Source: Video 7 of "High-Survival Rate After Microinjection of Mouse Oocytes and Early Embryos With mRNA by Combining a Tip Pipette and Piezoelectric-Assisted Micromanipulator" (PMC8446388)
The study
The authors combine a fine-tipped glass injection pipette with a piezoelectric-assisted micromanipulator to inject liquid samples, here mRNA encoding GFP, into the cytoplasm of mouse (ICR) oocytes and early embryos at several stages.

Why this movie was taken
It demonstrates the procedure on early cleavage-stage embryos. It is a single-panel transmitted-light view on an inverted microscope; no fluorescent signal is shown. Several embryos, each surrounded by a zona pellucida, lie in a drop of M2 medium. The wide, blunt pipette on the right is the holding pipette; the thin, tapered one on the left is the injection pipette. Piezo pulses are used to help penetrate the zona pellucida and cell membrane. Frame interval and playback speed are not stated. Scale bar 73.5 µm.

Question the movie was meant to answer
How are the blastomeres of an early embryo injected with this set-up, and how do the zona pellucida and cells respond?

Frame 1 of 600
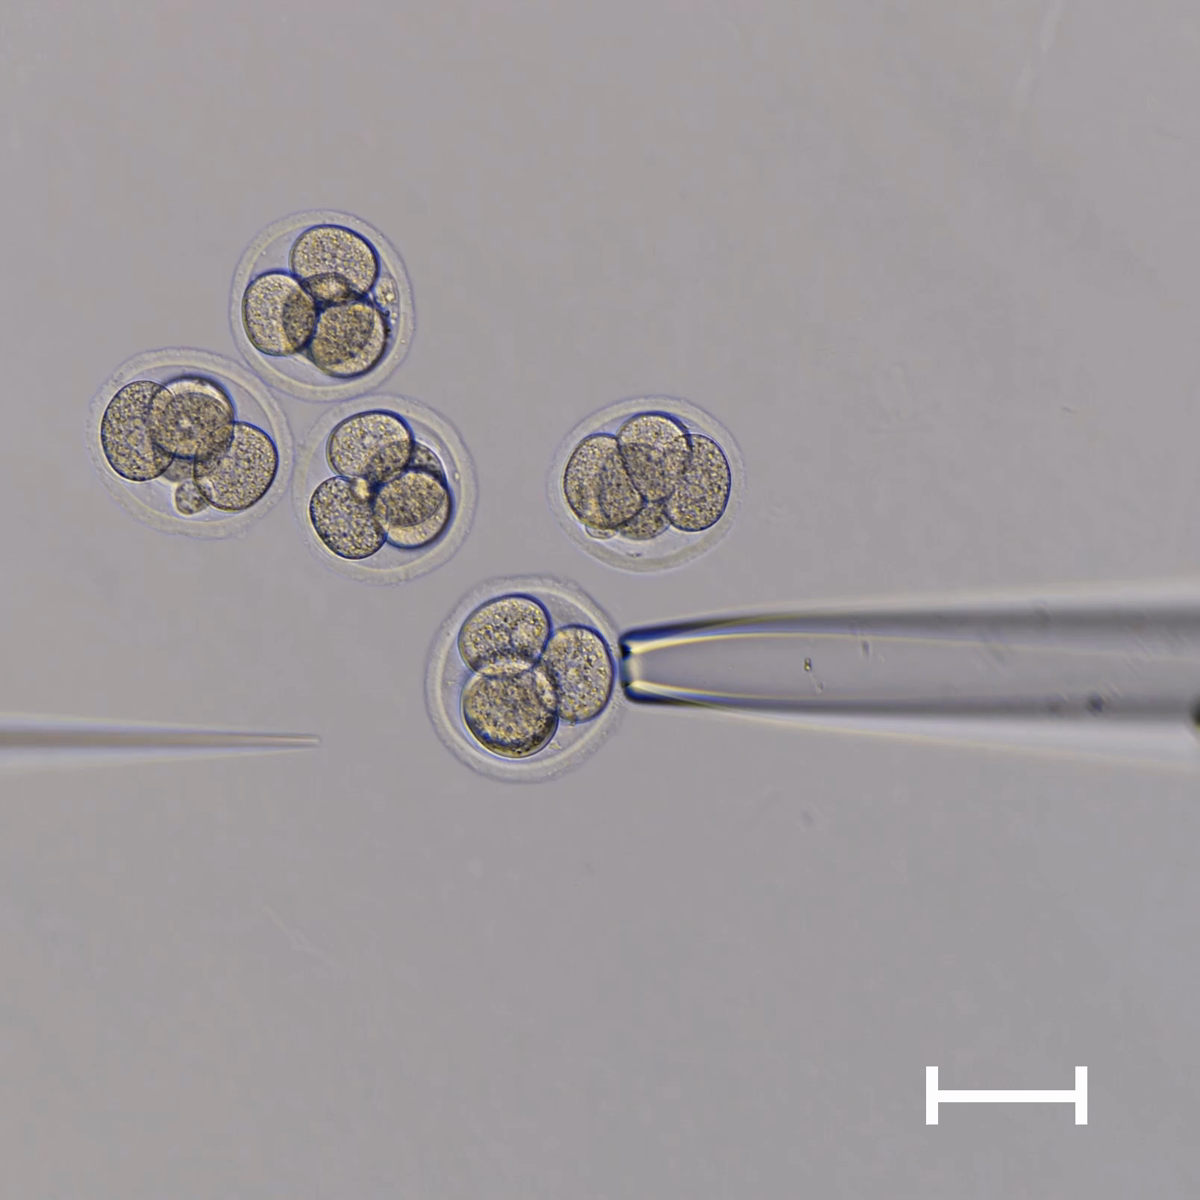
These are early mouse embryos in cleavage, when the egg's cytoplasm is divided into smaller cells without overall growth. Most show three or four large, granular blastomeres, with overlap hiding some; the held embryo shows three clearly, and a fourth probably lies underneath. The cells are still round with sharp borders, so they have not compacted, the E-cadherin-driven flattening that in mouse normally starts at the 8-cell stage. A small body beside the blastomeres in one neighbouring embryo is probably a polar body, though a cell fragment is possible.

Each embryo sits inside its zona pellucida, an elastic glycoprotein shell that keeps the weakly adherent blastomeres together, with fluid-filled perivitelline space between. mRNA has to pass two different barriers: this shell, then a soft, deformable plasma membrane backed by cortical actin. Once in the cytoplasm, it can be translated by the cell's own ribosomes. Because cleavage has separated the cytoplasm, each blastomere probably needs its own injection. The experiment asks whether piezo pulses can breach both layers and leave the cells able to reseal.

For now nothing has been breached: the holding pipette abuts the zona of one embryo, the injection tip is still in the medium, and that zona is round with its blastomeres smooth and intact.

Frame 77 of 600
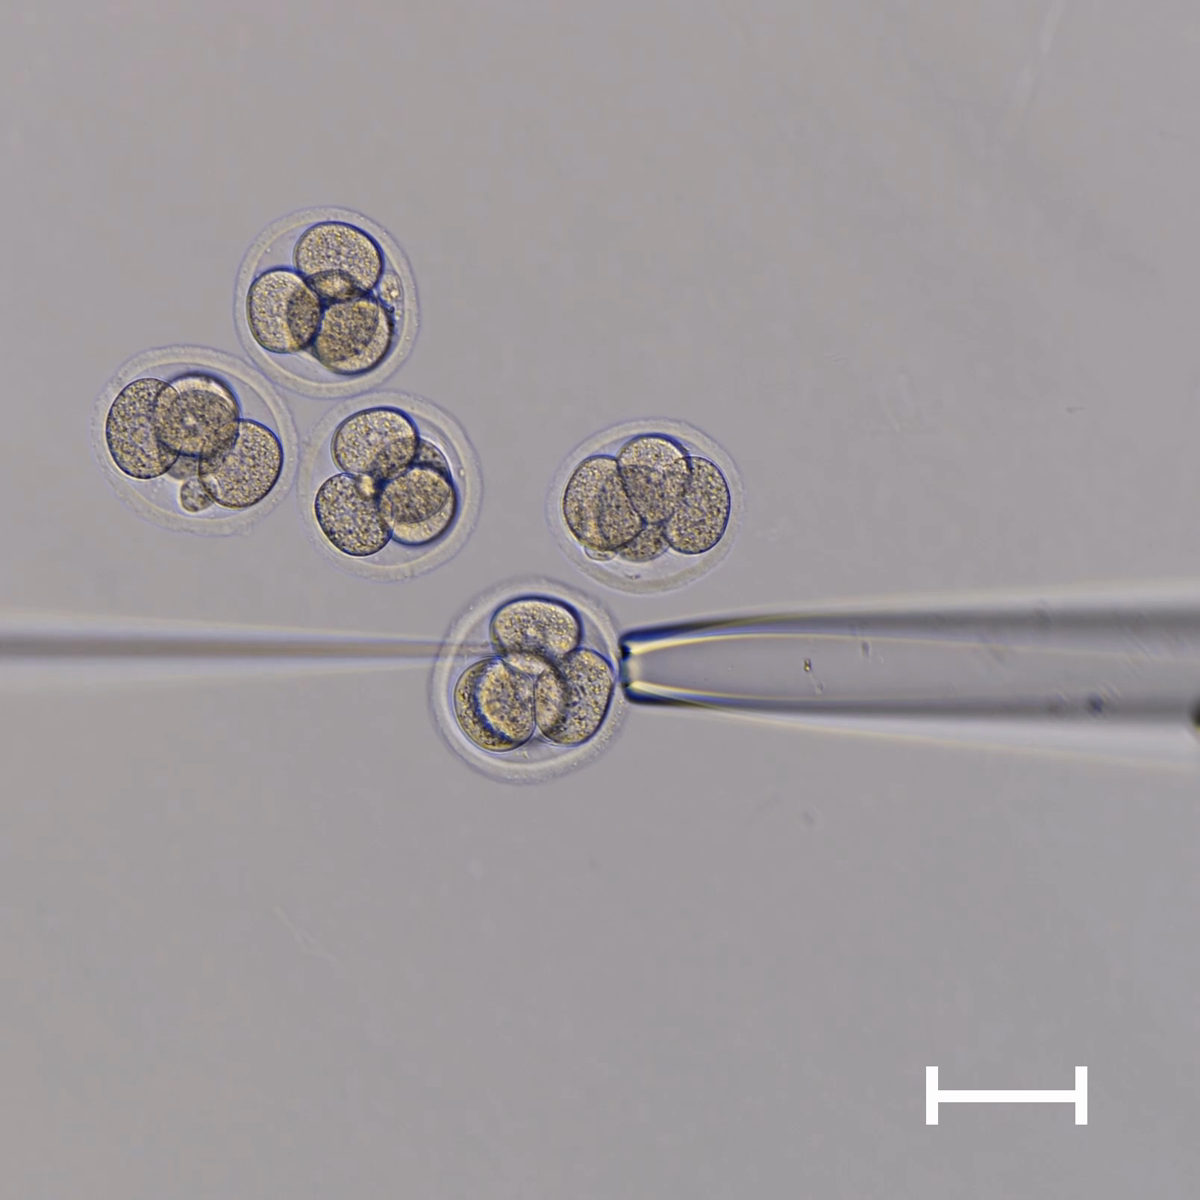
The held embryo has been rolled into position, its zona has probably been breached, and the tip is now pressing the upper blastomere inward. The injection pipette first touched the upper side of the zona and turned the embryo, so the changed cell arrangement is a new view of the same cells, not migration or division. Overlapping outlines in the lower cluster strengthen the case for a hidden fourth blastomere.

The pipette then met the zona near the upper blastomere and passed it. The zona stays nearly round, without a deep dent, which fits piezo pulses piercing the glycoprotein matrix locally, though the pulses themselves cannot be seen. A dark speck beside the shaft, just inside the shell, could be a zona fragment.

The blastomere's near edge has moved about 5 µm away from the pipette and its far edge less, so the cell is both pushed aside and slightly flattened. It holds that shape through most of the dwell, as a soft cortex would while its membrane folds around the tip without breaking. Contact with the cell is therefore well supported, but entry into the cytoplasm is not yet shown.

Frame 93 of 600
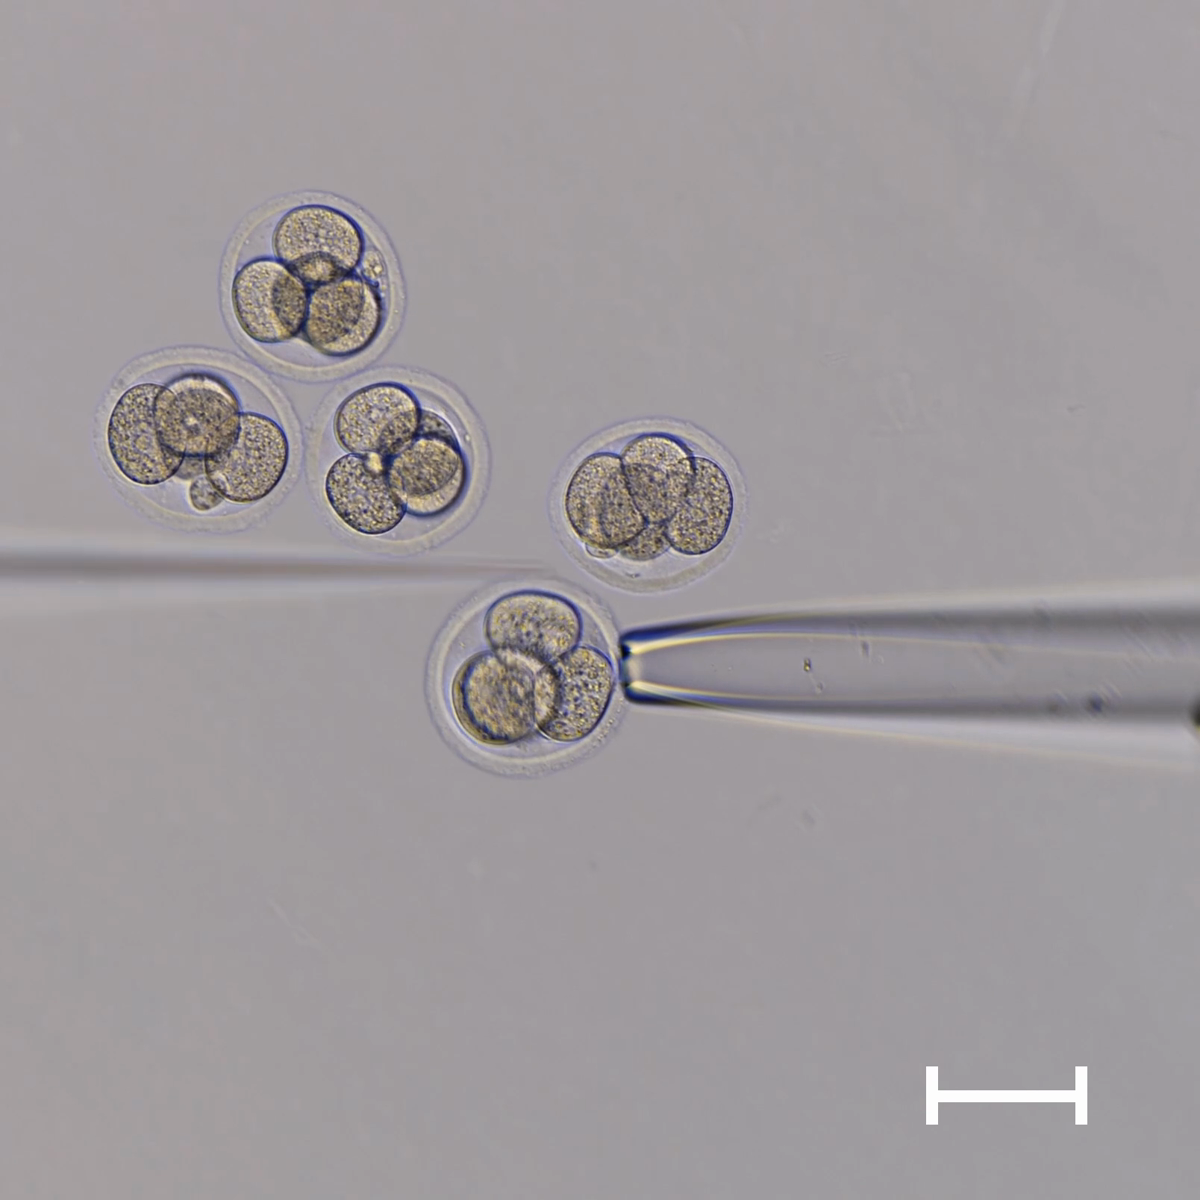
The upper blastomere springs back while the pipette is still at it, which suggests that its membrane gave way, and the cell comes through intact. Just after the last view its indented near edge begins to return toward the pipette, recovering about 2–3 µm over a few frames, and a small central patch of its cytoplasm changes pattern. The shaft is still in place, so complete withdrawal is not the cause, though a slight pull-back of the hidden tip could contribute. A membrane that breaks around a tip and relaxes along the shaft would behave this way.

The pipette is then withdrawn quickly, and the lower blastomeres' overlap changes slightly as the embryo tilts. The zona shows no visible tear, so any hole is narrow. The cell keeps a smooth edge and granular cytoplasm, without leakage or collapse, so the probable wound has probably resealed; in other cells repair is driven by calcium entering through the wound (PMC9527316). mRNA delivery remains unproven.

The pipette then swept past two neighbours, which shifted by up to about 10 µm as whole units, their blastomeres kept together by their zonae.

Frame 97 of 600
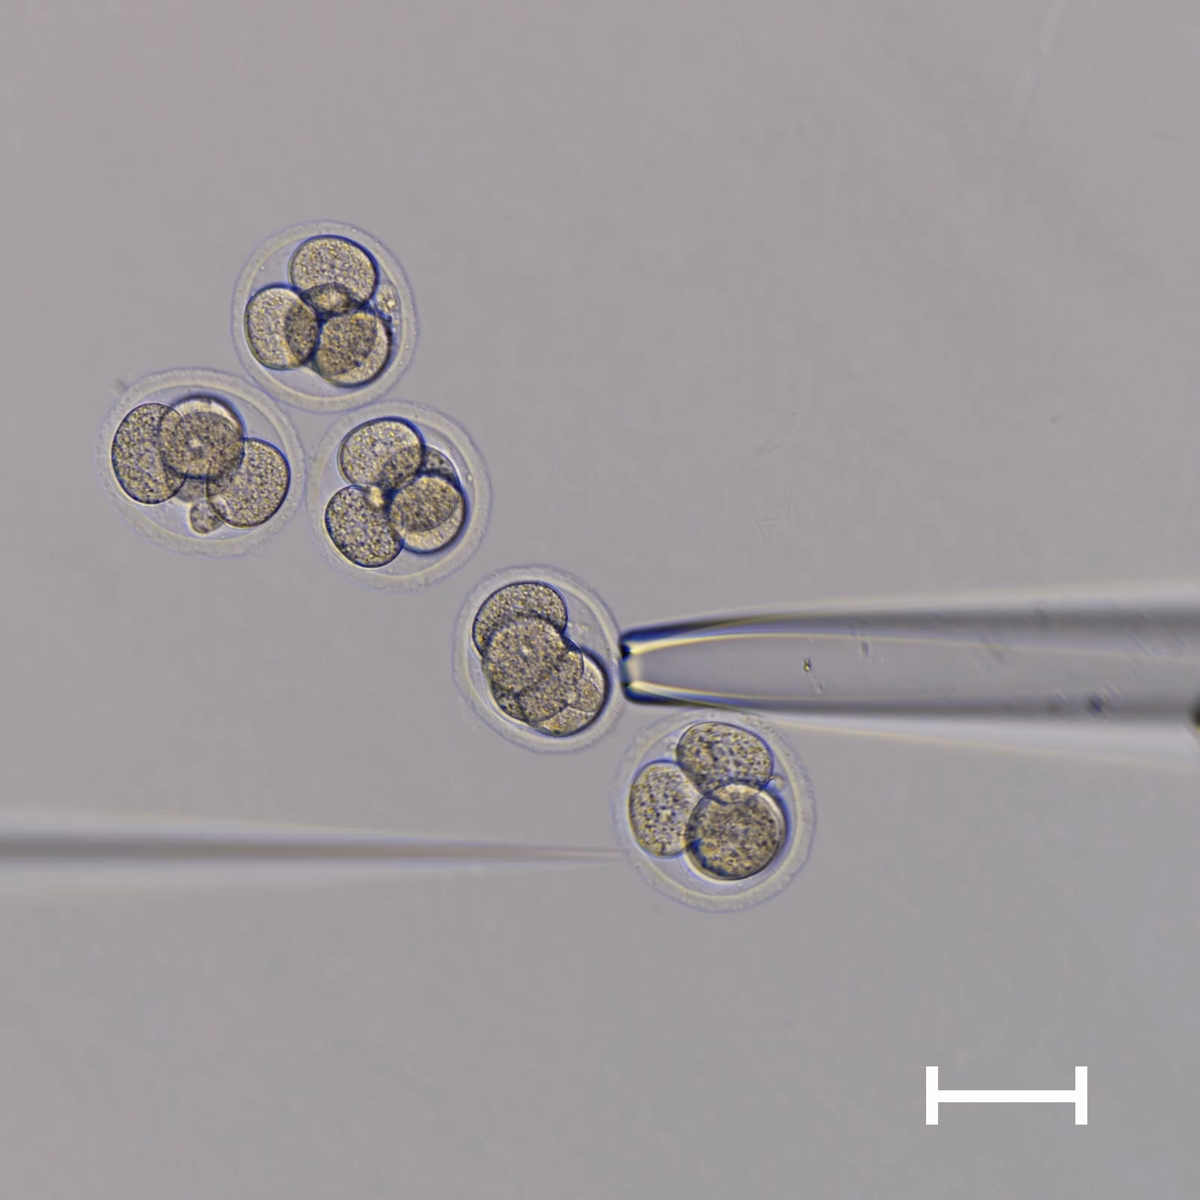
The treated embryo has been exchanged for an untreated neighbour, and it comes through the move without visible injury. It left the holding pipette as the injection pipette swept past, rotating as it went, and now lies just beyond the holder with the injection tip beside its zona. The neighbour moved into the vacant place, also turning. Its blastomeres now overlap in a new view, which comes from whole-embryo rotation rather than division or compaction. Contact with the pipette and dragged medium probably drove both movements, since the bystanders drifted slightly too.

In the released embryo, three blastomeres are visible, smooth and evenly granular, within a round zona. This weakens the case for a large unsealed membrane wound, which would probably make a cell swell, leak or darken, though slower lysis is still possible. Whether mRNA entered remains unknown, because translated GFP would appear only later and by fluorescence. The new embryo's zona meets the holder without visible distortion, and no puncture has begun.

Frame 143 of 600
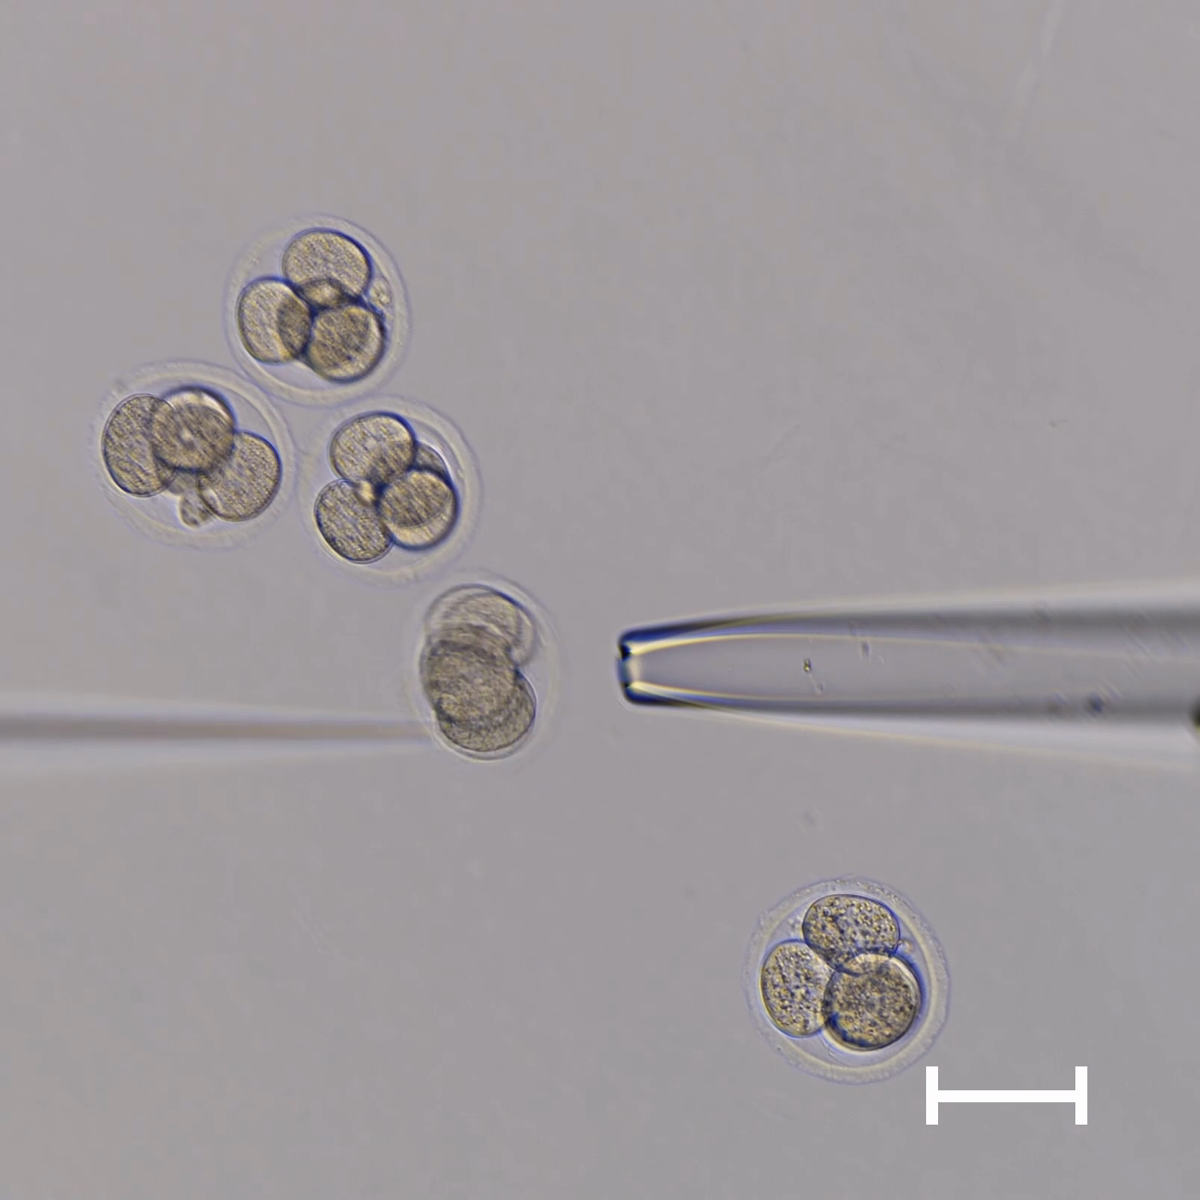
The second embryo is being turned as one body rather than injected: its blastomeres and zona rotate together at the holder, and no puncture is visible. The injection pipette passes alternately above and below it, and each pass brings a different overlap of cells into view. One of these views shows what look like four blastomeres and a small body that is probably a polar body, supporting a 4-cell stage. Turning probably serves to bring a chosen blastomere within reach of the tip.

For part of this time the blastomere facing the holder is drawn to a blunt point toward the holder's mouth, then rounds up again as the embryo turns. Suction through the pliable zona probably causes this, and the recovery shows how soft and elastic the cell's cortex is.

The embryo has now jumped off the holder and is blurred, so its cell borders cannot be judged. Release of suction or outflow probably freed it, as the bystanders drift slightly the same way.

The first embryo was pushed farther away early on and then stayed put. Its three visible blastomeres remain smooth, granular and unswollen, further weakening the case for rapid lysis, though delivery is still unproven.

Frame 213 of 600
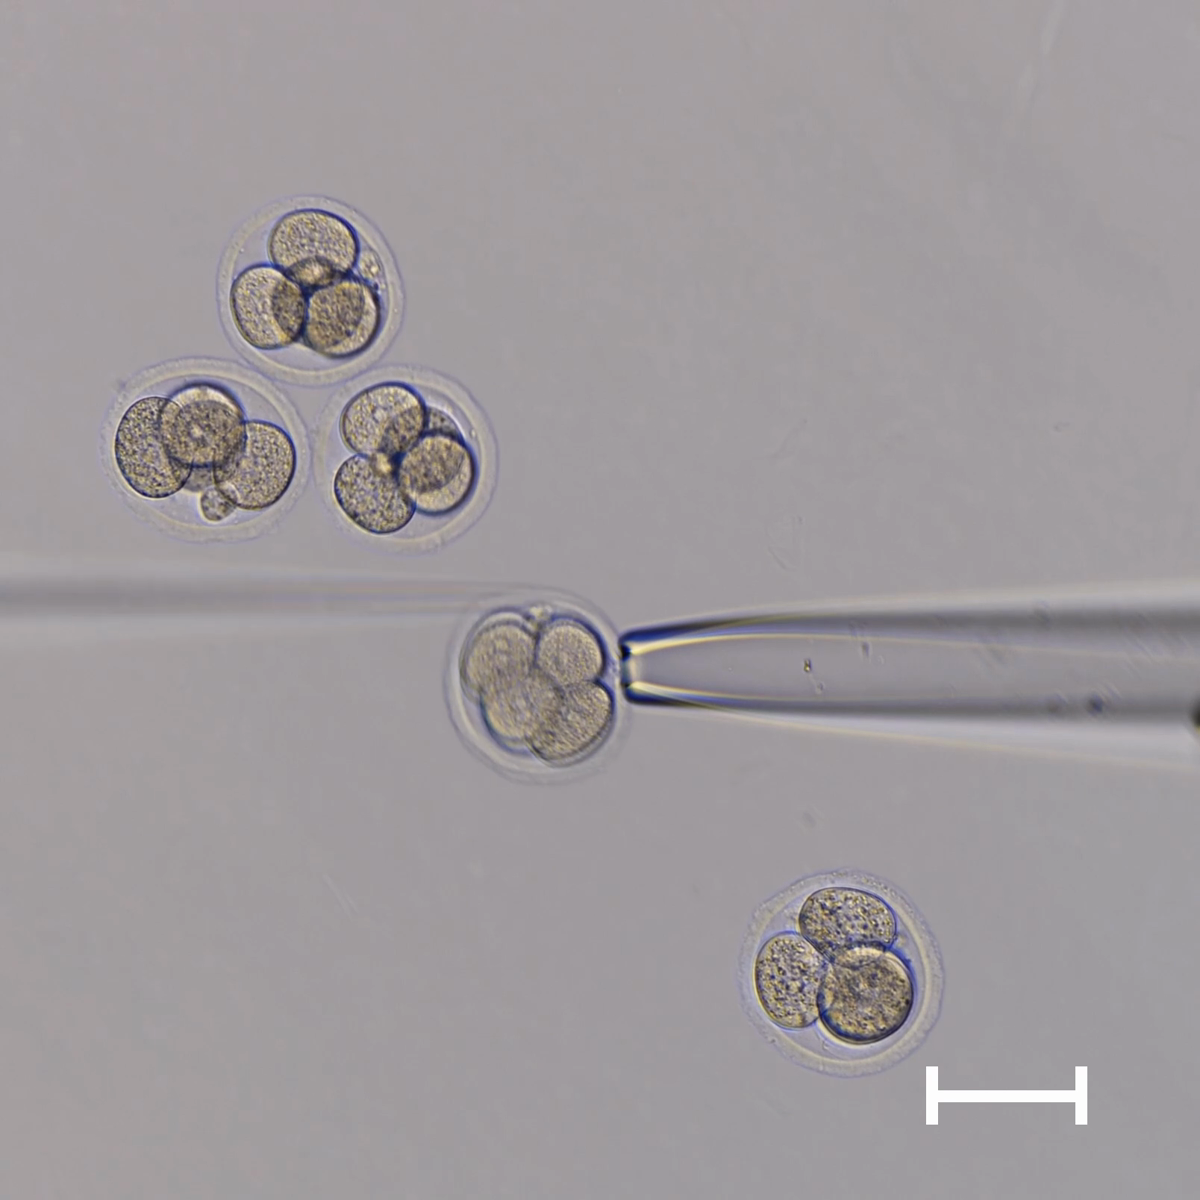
One blastomere of the second embryo has been indented and then has probably been punctured, with signs of liquid entering. Back on the holder, the embryo shows four separate blastomeres with a probable polar body between two of them, confirming the 4-cell stage. Pale round spots within the blastomeres are probably interphase nuclei with nucleoli, a landmark to avoid when aiming for cytoplasm.

The pipette met the zona facing away from the holder and passed it without denting it deeply, then pushed the adjacent blastomere's edge about 6 µm inward and held it there. Near the end of the dwell that edge abruptly sprang part of the way back, and in the same frame the granules of this cell alone were rearranged, with a smoother patch near its nucleus; the other three cells kept their pattern. The shaft was still in place. In piezo sperm injection a pulse breaks the egg membrane (PMC12401136), and a similar break followed by a small injected volume would explain both changes. A slight pull-back could add to the recoil but would not easily rearrange the cytoplasm.

After withdrawal the cell regained its former outline without leakage or collapse. The pipette then moved to the polar-body side and the embryo tilted. The first embryo still shows no lysis.

